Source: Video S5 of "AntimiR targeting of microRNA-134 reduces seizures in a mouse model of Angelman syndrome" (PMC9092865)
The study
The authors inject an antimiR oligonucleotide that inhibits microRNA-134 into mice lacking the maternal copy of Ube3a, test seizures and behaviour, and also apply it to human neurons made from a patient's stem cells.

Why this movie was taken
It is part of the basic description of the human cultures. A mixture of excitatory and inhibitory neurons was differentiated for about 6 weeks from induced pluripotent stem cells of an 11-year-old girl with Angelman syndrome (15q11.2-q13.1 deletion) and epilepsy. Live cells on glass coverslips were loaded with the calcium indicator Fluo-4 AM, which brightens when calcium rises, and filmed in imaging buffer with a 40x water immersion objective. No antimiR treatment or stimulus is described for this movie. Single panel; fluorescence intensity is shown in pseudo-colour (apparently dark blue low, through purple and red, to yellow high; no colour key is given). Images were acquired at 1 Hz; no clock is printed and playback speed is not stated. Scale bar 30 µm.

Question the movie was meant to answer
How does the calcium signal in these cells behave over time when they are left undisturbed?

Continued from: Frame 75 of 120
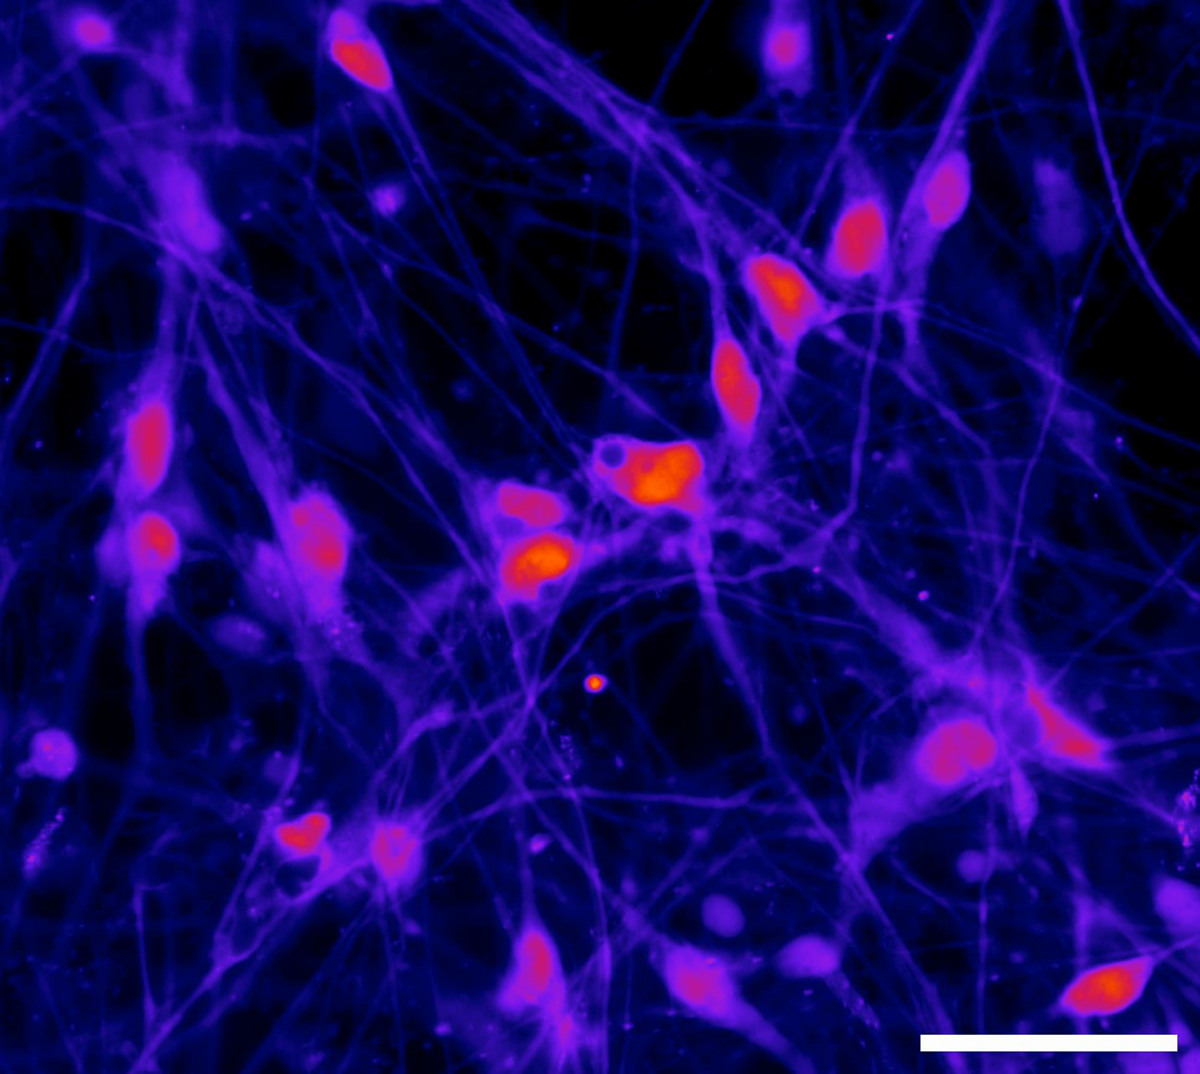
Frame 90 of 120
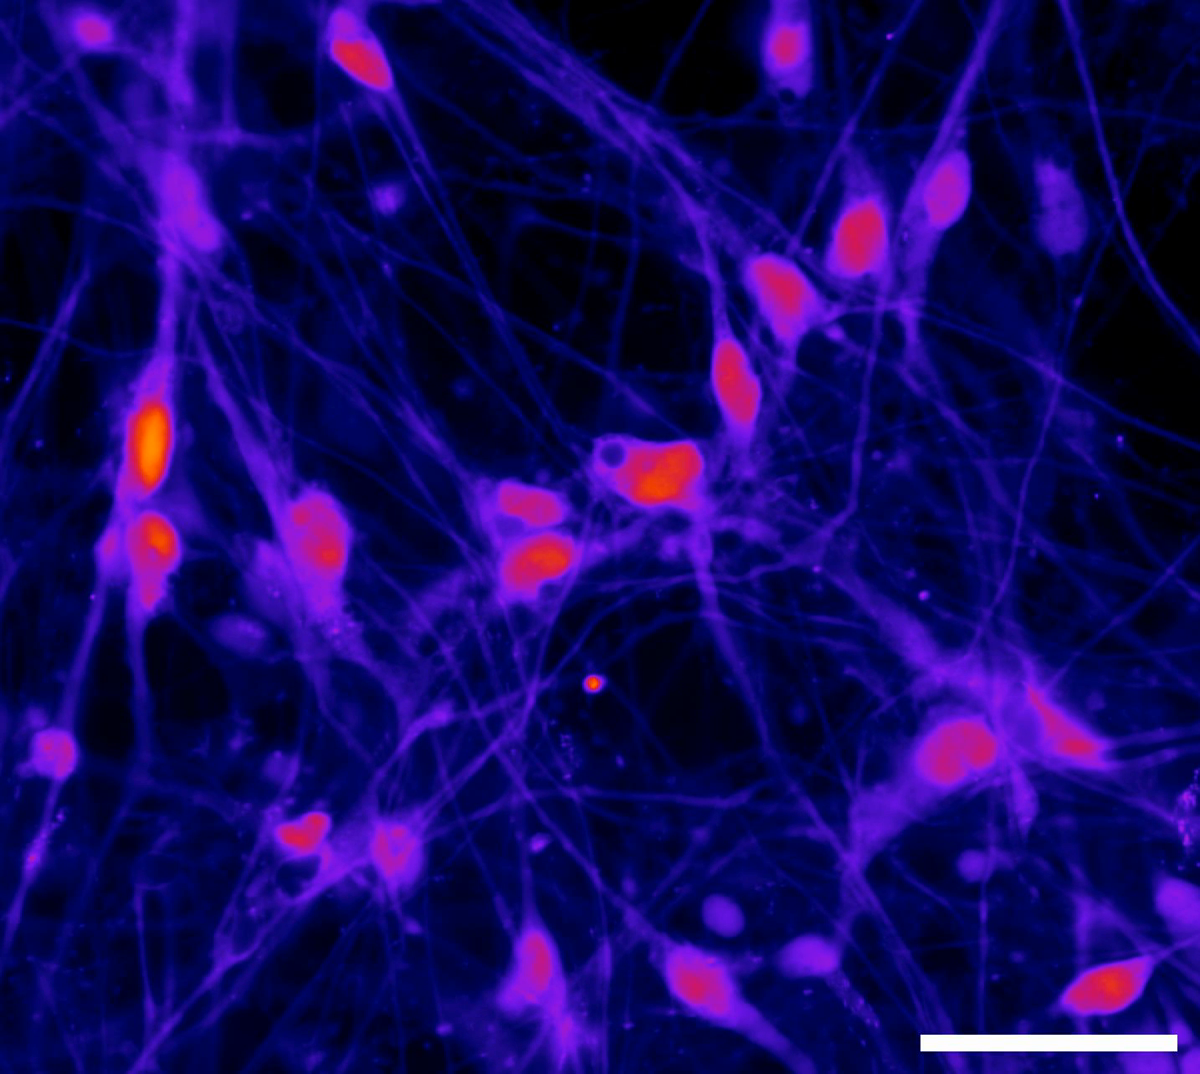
The culture is shifting its high-calcium state from early-recruited neurons to new ones. The elongated upper neuron of the left-hand pair, which had risen only slightly before, climbs from about frame 80 and is the brightest large soma by frame 90. Its ascending process brightens too, as does a long process running down past the lower soma. That process is probably its own, so calcium is entering across much of one cell, as sustained firing would cause. The lower soma rises less, possibly through shared input, although direct drive cannot be shown.

The first active neuron continues to fall, and the vacuolated neuron, its neighbour and the lower-right corner neuron now decline as well. The long neurite at the upper right edge also fades. Pumps and exchangers are probably outpacing weakening entry or release. Bleaching may contribute, but the left-hand pair, the soma at the upper edge and the broad lower-edge neuron brighten meanwhile, so uniform dye loss cannot explain the pattern. Recovery remains partial and unsynchronised.

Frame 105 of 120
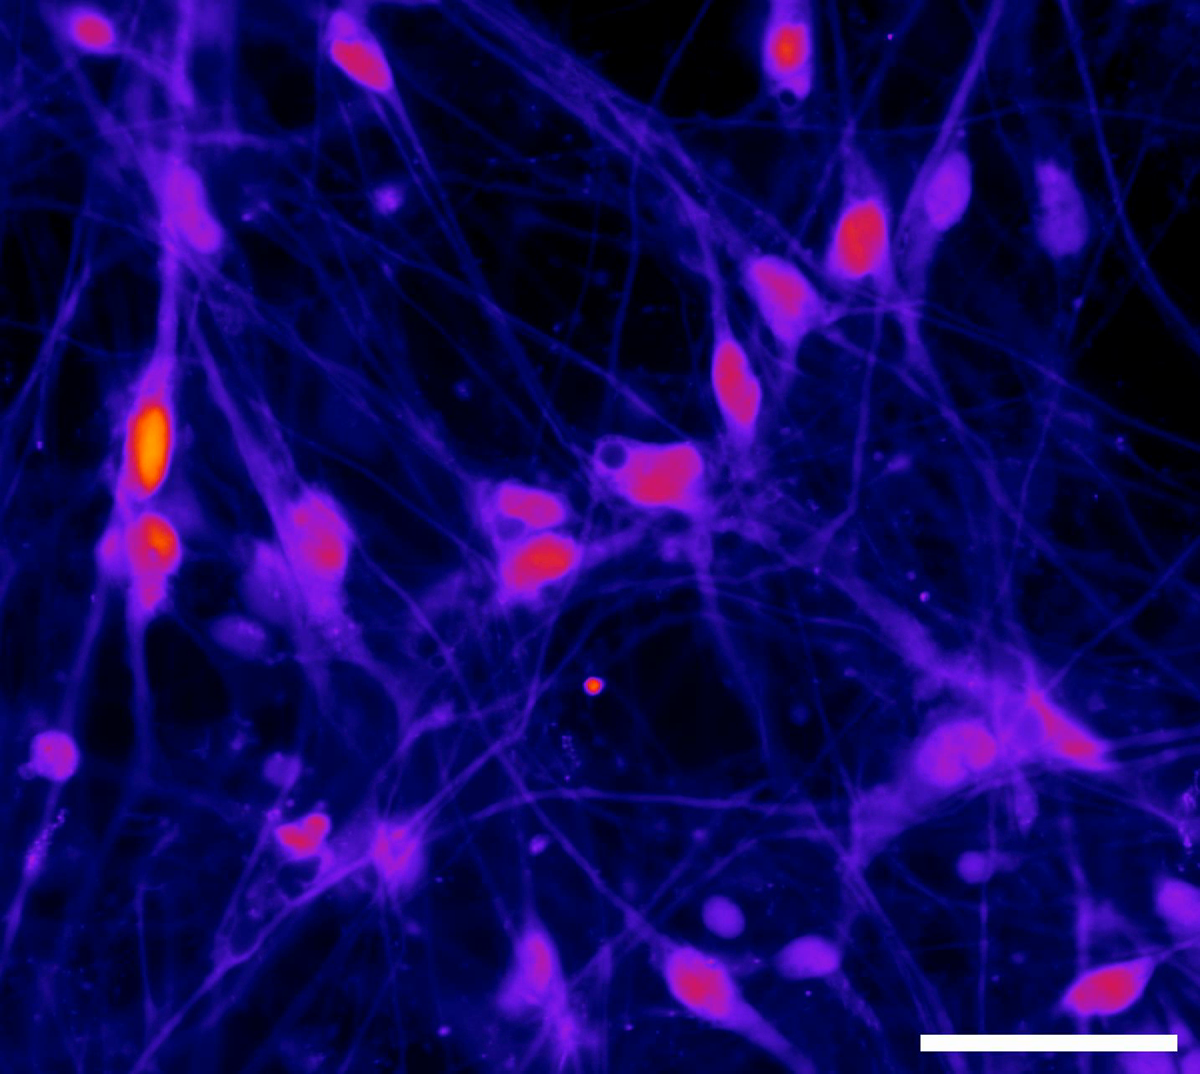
Recovery now dominates the centre and lower right, while calcium still rises in a few cells along the upper edge. The vacuolated neuron falls steadily from frame 90 to frame 105, losing about three-quarters of its rise, and the process descending from it dims too, so calcium is dropping across much of the cell. A single brief calcium load would usually clear within seconds, so this slow fall probably means that entry or release is tapering off rather than stopping at once; mitochondria returning stored calcium could also prolong it. The large soma beside the elongated lower-right neuron declines as well, as does the lower-right corner neuron.

The upper-right pair separates: its outer soma dims while the inner one stays high, so their similar rise did not commit them to recover together. Meanwhile the upper-edge soma brightens, as does the one in the upper-left corner, although its larger upper-left neighbour declines. The elongated left-hand neuron peaks near frame 96 and is already falling slowly by frame 105. Bleaching may deepen the dimming, but these opposite changes point to cell-by-cell calcium control.

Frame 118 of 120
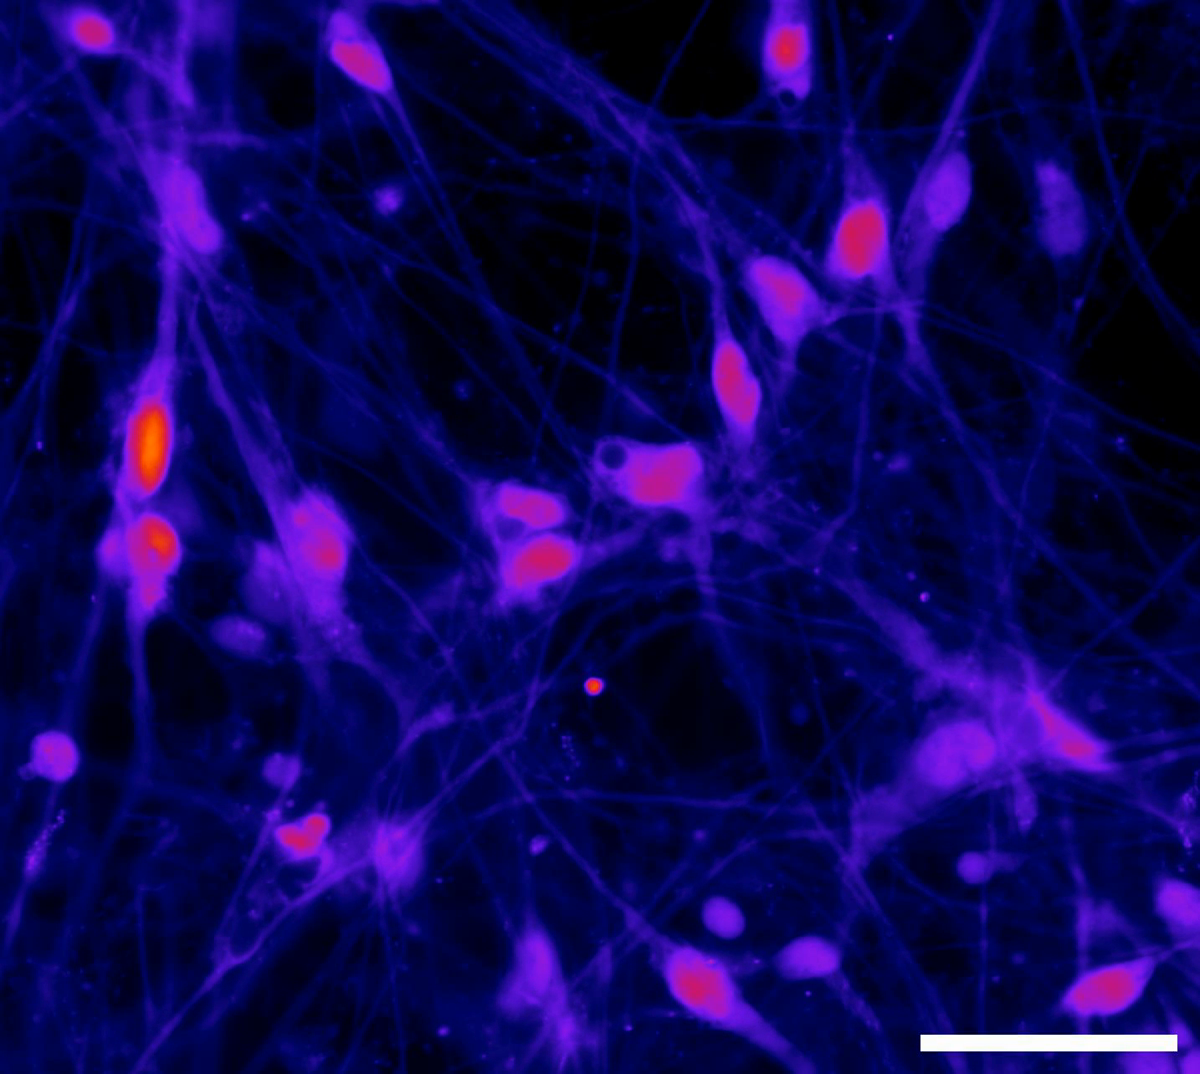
The culture closes in a broad, slow decline, with no new neuron clearly recruited. The elongated left-hand neuron continues to fall, and now the inner soma of the upper-right pair and the upper-edge soma dim too. The vacuolated neuron is back at about its starting level, with its descending process, the one clear full recovery among the active somata, and the first active neuron has lost about four-fifths of its rise. The vacuolated neuron's neighbour falls gradually throughout, and the star-shaped cell's crossing process fades further. Pumps and exchangers are probably still outpacing weakening entry or release. However, most of the field loses about a tenth of its signal and the small isolated bright body dims by a similar fraction, so bleaching may explain more of this shared fall than of the earlier, opposing changes. The broad lower-edge neuron and the small cell beside the star-shaped cell change little, so the dimming is not entirely uniform.

Left undisturbed, these neurons therefore show slow, staggered calcium rises and mostly partial recoveries, without a visible culture-wide burst. Firing remains a plausible driver, but these slow signals cannot establish it, and without a control they cannot be attributed to Angelman syndrome.

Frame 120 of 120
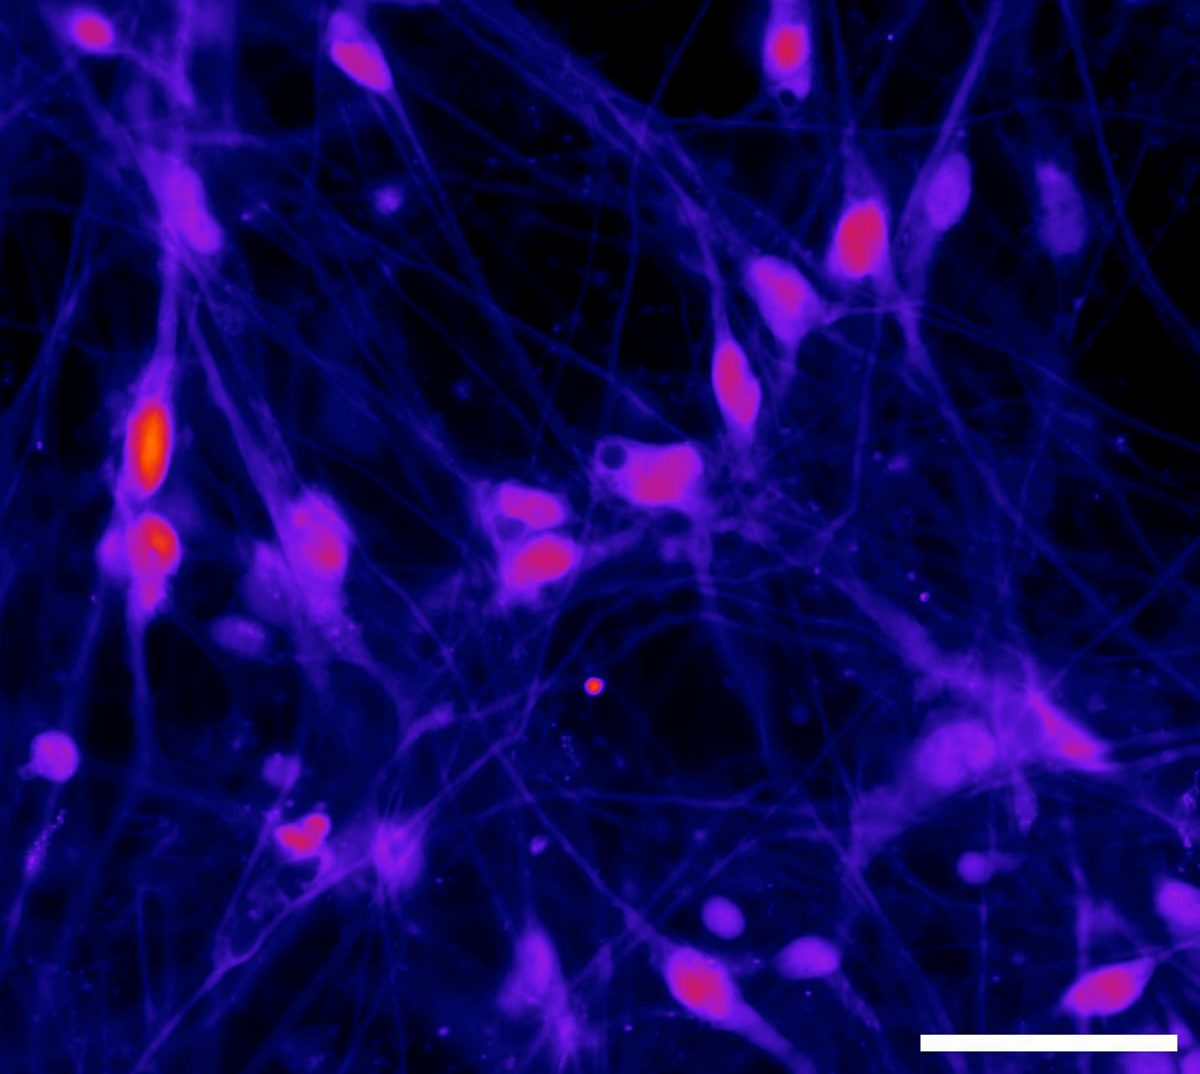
The neurons' calcium levels barely change over these last three frames: no soma or neurite starts a new rise, and the slow decline continues by only a few per cent. The elongated left-hand neuron remains the brightest large soma, with the one below it next. The inner soma of the upper-right pair and the vacuolated neuron's neighbour stay clearly raised, while the vacuolated neuron itself sits near its starting level.

So slow a change at 1 Hz means that entry or release and clearance are nearly balanced in each cell. It does not show that the cells are silent, because isolated spikes could go undetected. The differences between somata probably reflect where each neuron is in its own slow rise and recovery, as well as unequal dye loading. The recording ends before the left-hand pair has clearly recovered, so the full length of these calcium elevations, and whether they recur, remains unknown.

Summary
These human Angelman syndrome neurons balance calcium entry and store release against removal by pumps and exchangers; Fluo-4 reports the result. If each movie frame is one 1 Hz image, the recording lasts about two minutes. Most somata start low to moderate. A neurite steps up by frame 4; the first active soma brightens from about frame 9 and nearly plateaus by frame 21–24. The vacuolated neuron, its neighbour and the outer upper-right soma have joined by frame 32, when several neurites are also bright. The inner upper-right, upper-left and lower-right somata have followed by frame 60. After about frame 63 the early neurons decline one by one while the left-hand pair climbs, the elongated one peaking near frame 96. The vacuolated neuron returns to about its starting level, but most active somata remain above theirs at frame 120. Sustained firing with slow clearance is a probable cause, but spikes were not recorded. Small bright bodies fade steadily without blurring, and the outlines of the vacuole and a quiet soma do not sharpen, so bleaching explains their loss better than refocusing. The quiet soma loses only about an eighth of its signal, so dye loss in cytoplasm is probably modest.

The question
Partly answered. Left undisturbed, nearly all the somata followed make one slow calcium-signal rise lasting tens of frames, with staggered onsets, no clear spatial order and mostly incomplete recovery. Frames 1, 32, 60 and 105 show the changing set of bright somata, and frame 120 the residual elevation. I saw no culture-wide synchronous burst and no clear repeated full transients in a single soma, though the outer upper-right soma dips and rises again, and one neurite flashes at frames 19–21 before a later, slower rise. The first active neuron's rise and fall are the strongest evidence for a real calcium change, because its outline stays recognisable while neighbours behave differently. Bleaching and light stress remain unresolved, 1 Hz misses single spikes, and there is no control culture, so neither network firing nor a disease effect can be established. In other work at 10–20 weeks, Fluo-4 transients in Angelman neurons were blocked by tetrodotoxin and fewer than in controls (PMC5413969).

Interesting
First, calcium stays high in several somata for tens of frames. Almost every soma followed rises once and none is clearly recovering from an earlier event at frame 1, so the start of imaging may itself be a trigger; that is a guess. Fluo-4 loading alone induced slow calcium spikes in rat suprachiasmatic cells (PMC2835761). Prolonged depolarisation is another candidate, since Angelman neurons become relatively depolarised by 6–8 weeks in culture (PMC5413969). I am moderately sure of the elevation, unsure of its cause. Tetrodotoxin, calcium-free buffer, store depletion, reduced light and a genetically encoded sensor, with electrical recording, would separate these, and isogenic corrected neurons would test for a disease effect.

Second, the long process from the star-shaped cell past the triangular cell to the upper-right somata brightens in sequence over frames 25–29, advancing about 7 µm per frame in its ascending stretch, and the outer soma follows. Other neurites brighten along tens of micrometres within one frame. A slow store-release wave could explain the difference, but so could overlapping processes or changing calibre. Confidence is moderate in the delay, low in the cause. Sparse labelling with faster imaging and store blockers would test it.

Third, the central neuron keeps a dark inclusion throughout, and another becomes visible beneath the upper-edge soma from about frame 75, as the cytoplasm around it brightens while the inclusion stays dark. These could be vacuoles from stress or altered degradation. I am confident they exclude dye, unsure of their identity. Lysosomal and membrane markers, with viability dyes, would help.

